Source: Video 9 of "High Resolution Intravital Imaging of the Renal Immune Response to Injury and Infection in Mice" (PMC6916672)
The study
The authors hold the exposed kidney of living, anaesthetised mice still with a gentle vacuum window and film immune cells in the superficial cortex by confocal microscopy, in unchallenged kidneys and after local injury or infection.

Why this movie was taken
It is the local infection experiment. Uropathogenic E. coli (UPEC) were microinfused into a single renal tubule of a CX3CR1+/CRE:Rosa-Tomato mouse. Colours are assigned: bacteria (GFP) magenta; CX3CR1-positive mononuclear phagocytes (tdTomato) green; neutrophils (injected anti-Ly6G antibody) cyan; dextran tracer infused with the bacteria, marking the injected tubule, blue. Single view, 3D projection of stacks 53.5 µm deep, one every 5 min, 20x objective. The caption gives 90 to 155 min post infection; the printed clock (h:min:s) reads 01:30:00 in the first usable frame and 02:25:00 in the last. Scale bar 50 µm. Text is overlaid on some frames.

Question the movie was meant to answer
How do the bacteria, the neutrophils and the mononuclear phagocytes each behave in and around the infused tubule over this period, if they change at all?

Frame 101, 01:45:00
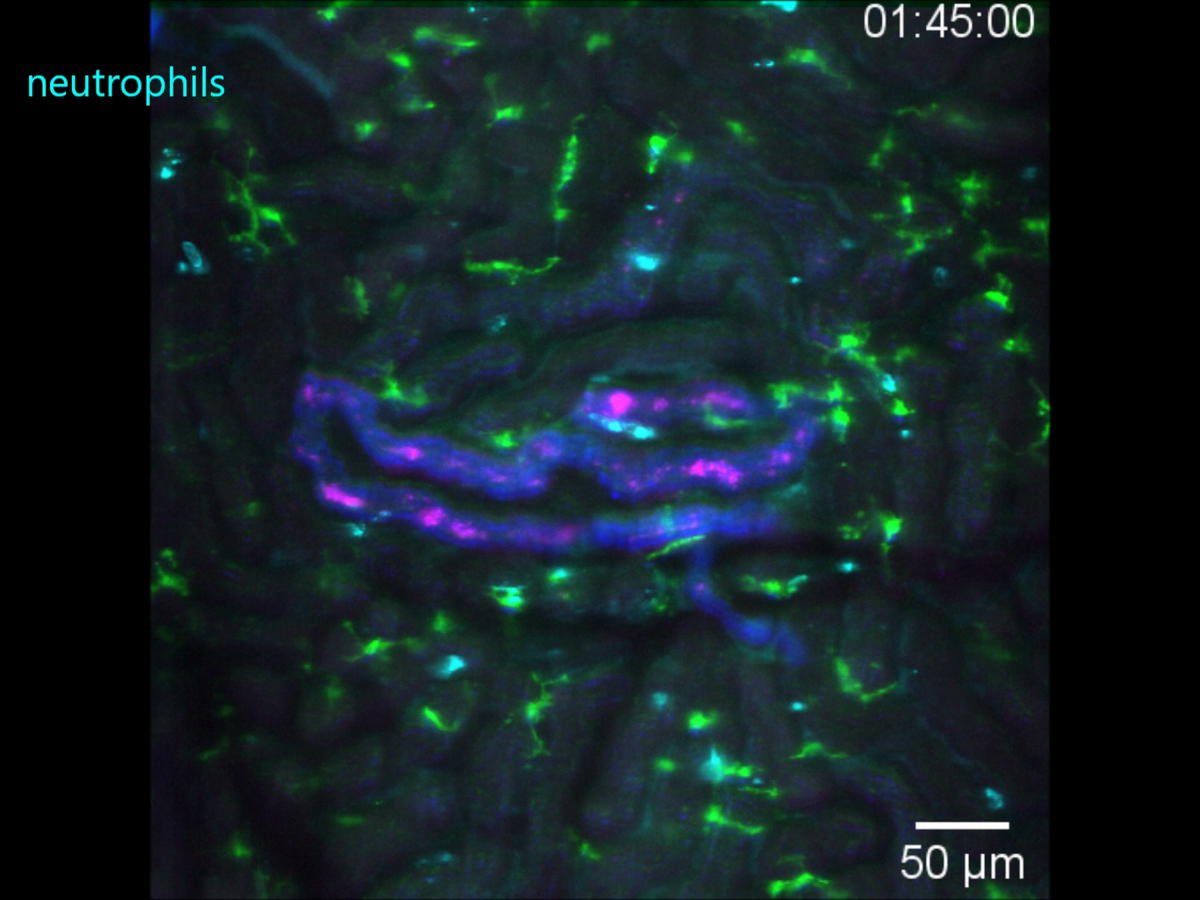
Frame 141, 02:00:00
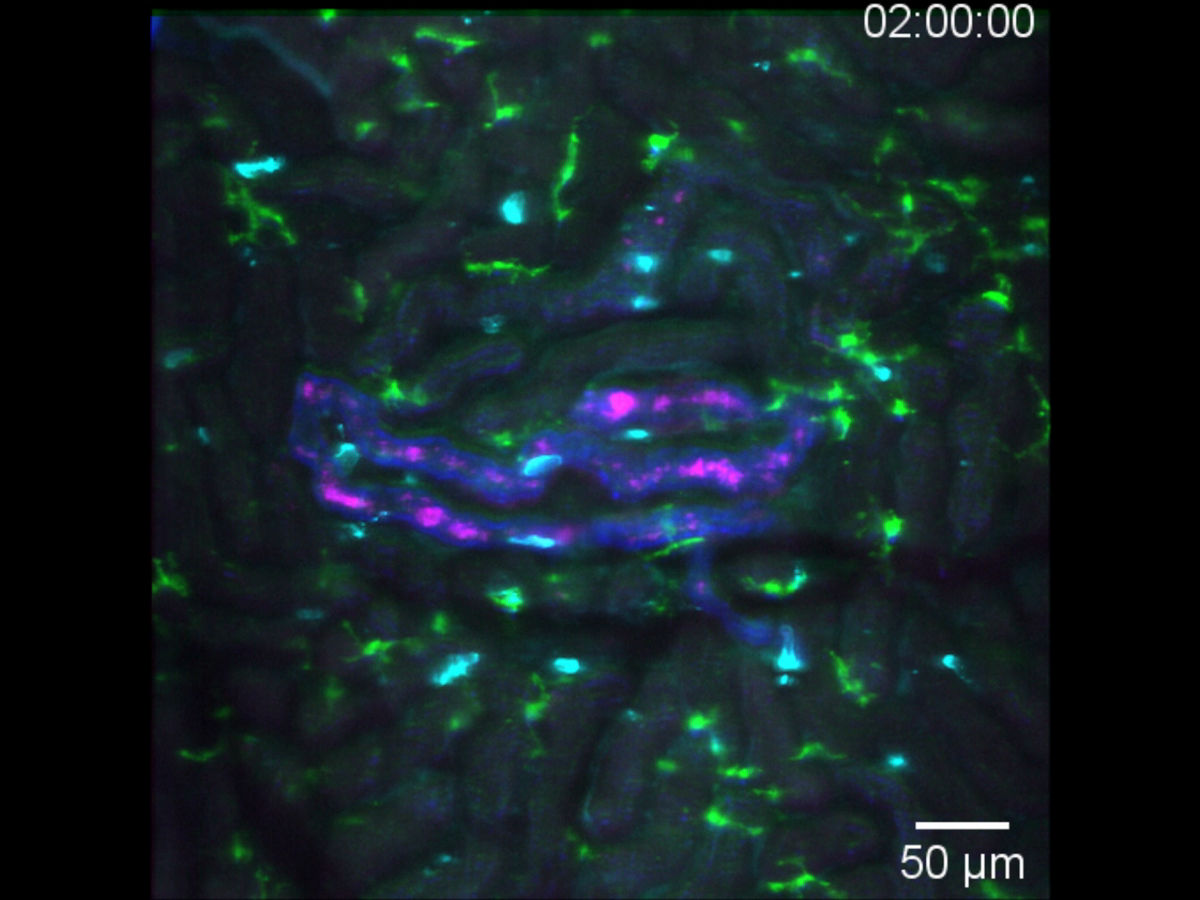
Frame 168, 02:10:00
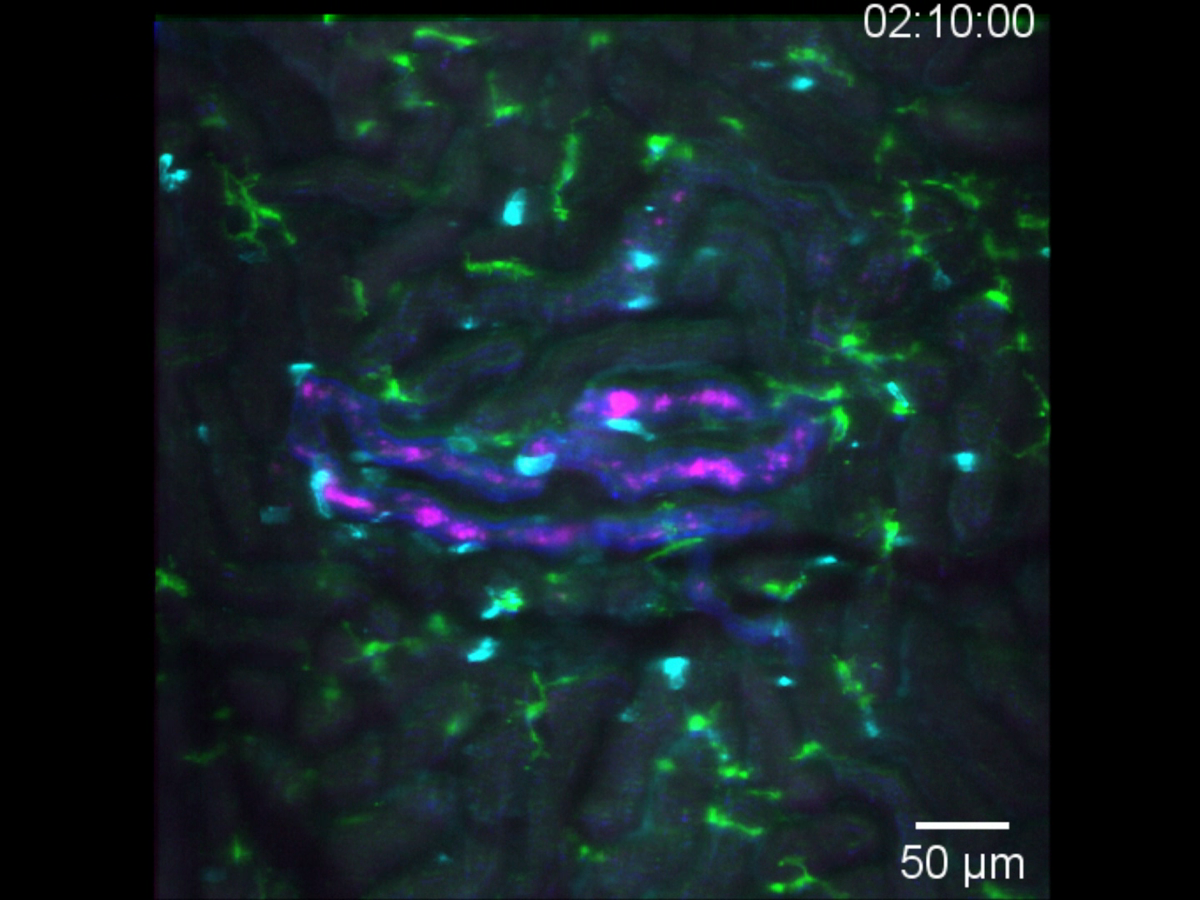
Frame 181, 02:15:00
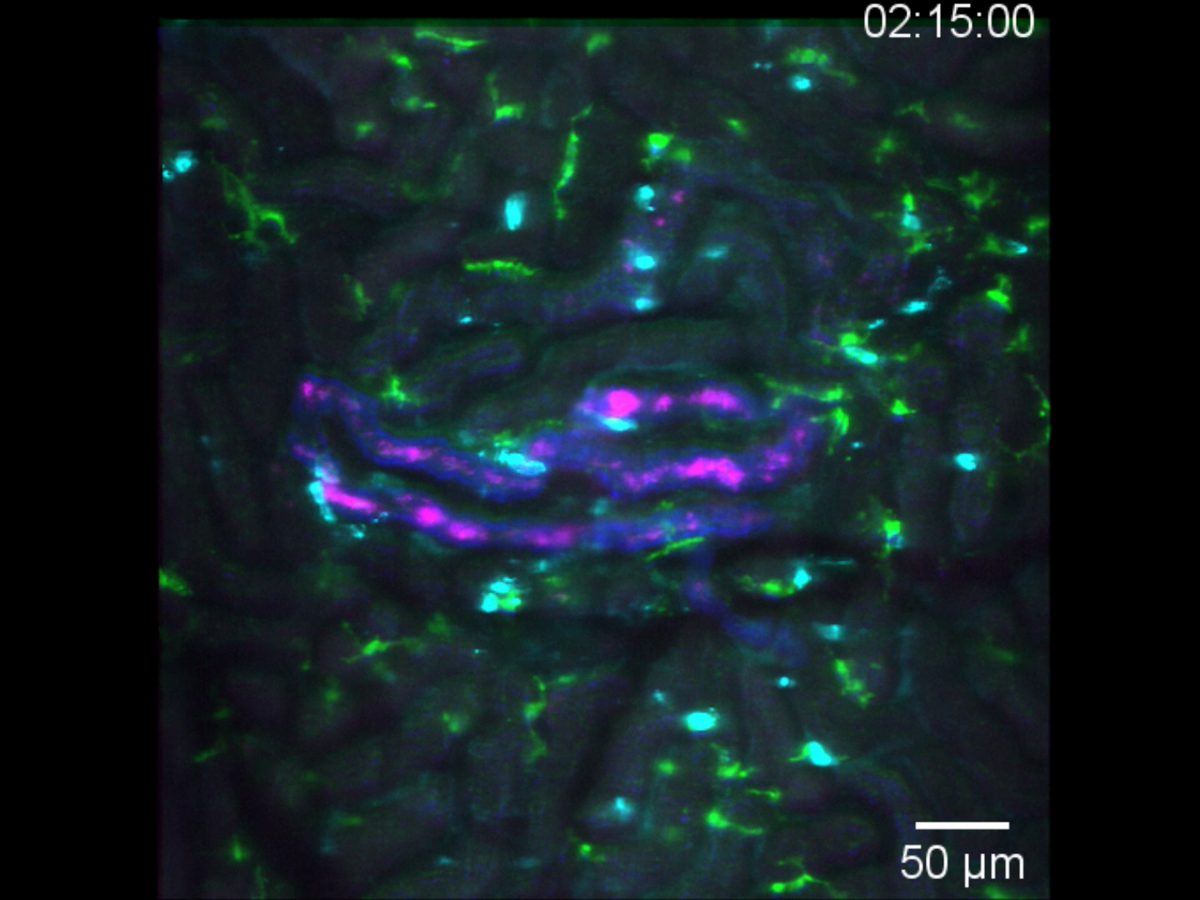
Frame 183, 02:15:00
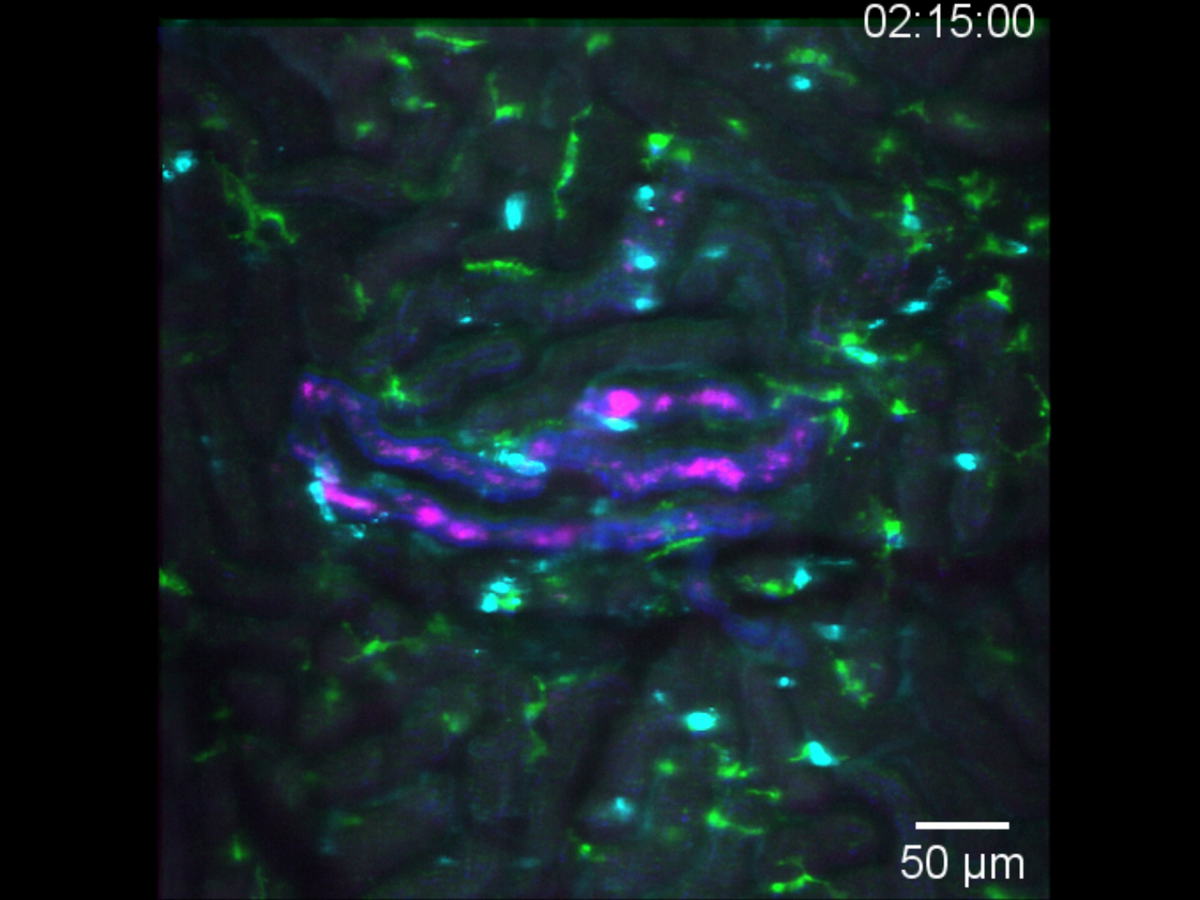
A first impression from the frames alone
Neutrophils visit one phagocyte, leave, then return as a persistent cluster while it fades. Seen: Ly6G signal lies over this phagocyte as bars at 01:45, together with a smaller neighbouring phagocyte, and is much reduced from 01:50. It returns at 02:10, becomes several lobes at 02:15, one mass at 02:20, a rounded and partly hollow form at 02:30 and a ragged form at 02:35, while tdTomato falls to about a fifth. The smaller neighbour, covered at 01:45, is hardly visible by 02:10. Known: in other tissues neutrophils can swarm at sites of cell death. Inference: this may be a small swarm on a damaged resident cell outside the tubule, starting after a scouting visit, or the phagocyte may be taking up neutrophils or Ly6G-labelled material. If it is a swarm, the target is a host cell and not the bacteria.

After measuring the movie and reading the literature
Kidney phagocyte breaks up under a neutrophil cluster
Beside one kidney tubule infected with E. coli, two resident immune cells that had looked stable broke into granules within the same five-minute interval, and neutrophils had gathered on one of the two just before.

What cannot be tested comes first: no death or nuclear dye, no single planes, 5-min intervals, no sham time lapse opened. Death, neutrophil number, shared depth and cause are inferences. The claim kept is small: 2 phagocytes in one recording break into granules, and a neutrophil cluster lies over 1 of the 2.

The key control was Video 10, the same recording without the neutrophil channel. It registers with Video 9, so subtraction isolates Ly6G and Video 10 shows the phagocyte alone. The reported visit and departure are wrong: a Ly6G patch of 44-66 µm2 overlies the cell at all eight points from 1:30 to 2:05, and Figure 7A shows cyan there at 60 min. Only this 1 of 47 phagocytes had such a lasting patch. It may be ingested material or a parked neutrophil.

The later cluster is real. A separate body touches the cell at 2:10, lobes cover 253 µm2 at 2:15, and one mass of 307 µm2 covers it at 2:20 and persists. The phagocyte is whole at 2:15; at 2:20 it is a remnant with about four granules; by 2:35 its tdTomato is 0.31 of baseline against a median of 0.76 in 48 phagocytes. Discrete granules argue against bleaching or defocus.

A second phagocyte about 127 µm away granulates in the same interval with no Ly6G in its mask. Other results also speak against a general link: the target ranks only 7th of 48 by loss, 1 of 9 strong losers has a lasting cluster, and a phagocyte touched by a neutrophil at 2:20 survives. So neutrophils appear neither necessary nor sufficient for break-up. At the target they arrive first, so either order of cause is open, as is projection: the mass lies about 8 µm above the remnant.

No independent recording repeats the sequence: Video 11 shows neutrophils massing on bacteria; sterile-injury Videos 7/8 show neutrophil masses and some rounded or granular phagocytes; Video 6 shows neither but is a weak control. The antibody clone RB6-8C5 may also label monocytes.

The paper calls the network similar and stable. That may hold for the population; it does not describe these two cells. Neutrophils gathering where a few cells die is known (PMC9038224), as is UPEC killing of macrophages in culture (PMC5989160). What is left as new is one example in which the candidate target is a resident kidney phagocyte.

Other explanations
A. Neutrophils break the phagocyte (20%). For: bodies arrive at 2:10-2:15 while it is whole, granules at 2:20. Against: cell (393,392) breaks up with no Ly6G in its mask; cell (540,710) is touched and survives.
B. Cluster unrelated to the break-up, by coincidence or projection from a capillary at another depth; a common trigger (toxin, ischaemia, phototoxicity) damages several cells (30%). For: two cells in one 5-min interval; 8 of 9 strong losers lack a lasting cluster; 8 µm offset. UPEC CFT073 kills mouse macrophages through HlyA (PMC5989160), but LT004's toxin status and toxin outside the tubule were not checked. Against: the mass stays over this cell and follows its outline at 2:15-2:20.
C. The phagocyte takes up neutrophils or labelled material (10% for the late mass; likelier for the early patch). For: steady patch 1:30-2:05, hollow form at 2:30. Against: the late mass is larger than the shrinking phagocyte.
D. Display overlap, bleaching, defocus or cell movement (10%). For: median phagocyte also falls to 0.76 by 2:35 and 9 of 48 fall to 0.40 or less, some of them noise or gradual dimming. Against: Video 10 has no cyan layer; granules are discrete; lateral shift at most 0.25 px.
E. Some stained cells are Ly6C-positive monocytes: Table 1 lists clone RB6-8C5, which by established knowledge also binds Ly6C. This changes the identity of the cells and is compatible with A-C; not testable here.

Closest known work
NEAREST OPENED: PMC9038224 (opened in passages), review: death of a few cells can attract neutrophils and start clusters unless resident macrophages cloak the lesion (citing Uderhardt 2019). Same: small neutrophil cluster at a suspected damaged cell. LEFT AS NEW: the candidate target is itself a resident phagocyte, in an infected kidney, in one example.
PMC6916672 (source, opened): same recording; reports recruitment and a stable network, not this event.
PMC5989160 (opened in passages): UPEC CFT073 kills human and mouse macrophages in culture through HlyA. Differs: in vitro, no neutrophils.
Abstract openings only: PMC7660907, dermal macrophages and neutrophils in Leishmania infection; PMC8298094, zebrafish swarms around a pioneer neutrophil; PMC5964241, neutrophil traps promote macrophage pyroptosis.
From memory, not found by my search, untested: Chtanova 2008, lymph-node neutrophil swarms associated with removal of sinus macrophages. If as remembered, it would narrow the novelty further.

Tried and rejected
Scouting visit then return: rejected, Ly6G signal present at 8 of 8 points from 1:30 to 2:05. Green loss as pure cyan overlap: rejected with Video 10. Bacteria inside the target: no distinct red signal; a structure beside the faint neighbour brightens in red, so bacterial material there is possible and was not pursued. Lateral drift: 0.25 px or less. Ly6G contact as predictor of loss: not supported; of 9 of 48 phagocytes ending at or below 0.40 only 1 had a lasting cluster. Contact without loss was seen at (540,710) but not counted field-wide. Number of dying cells: not given, since some strong losers are noisy or low-intensity, and two near (400,750) dim gradually without obvious granules. The granule counter is noisy on branched cells: cell (393,392) already read 7-10 objects before break-up against 11-13 after, so its break-up rests mainly on the images and on the loss.

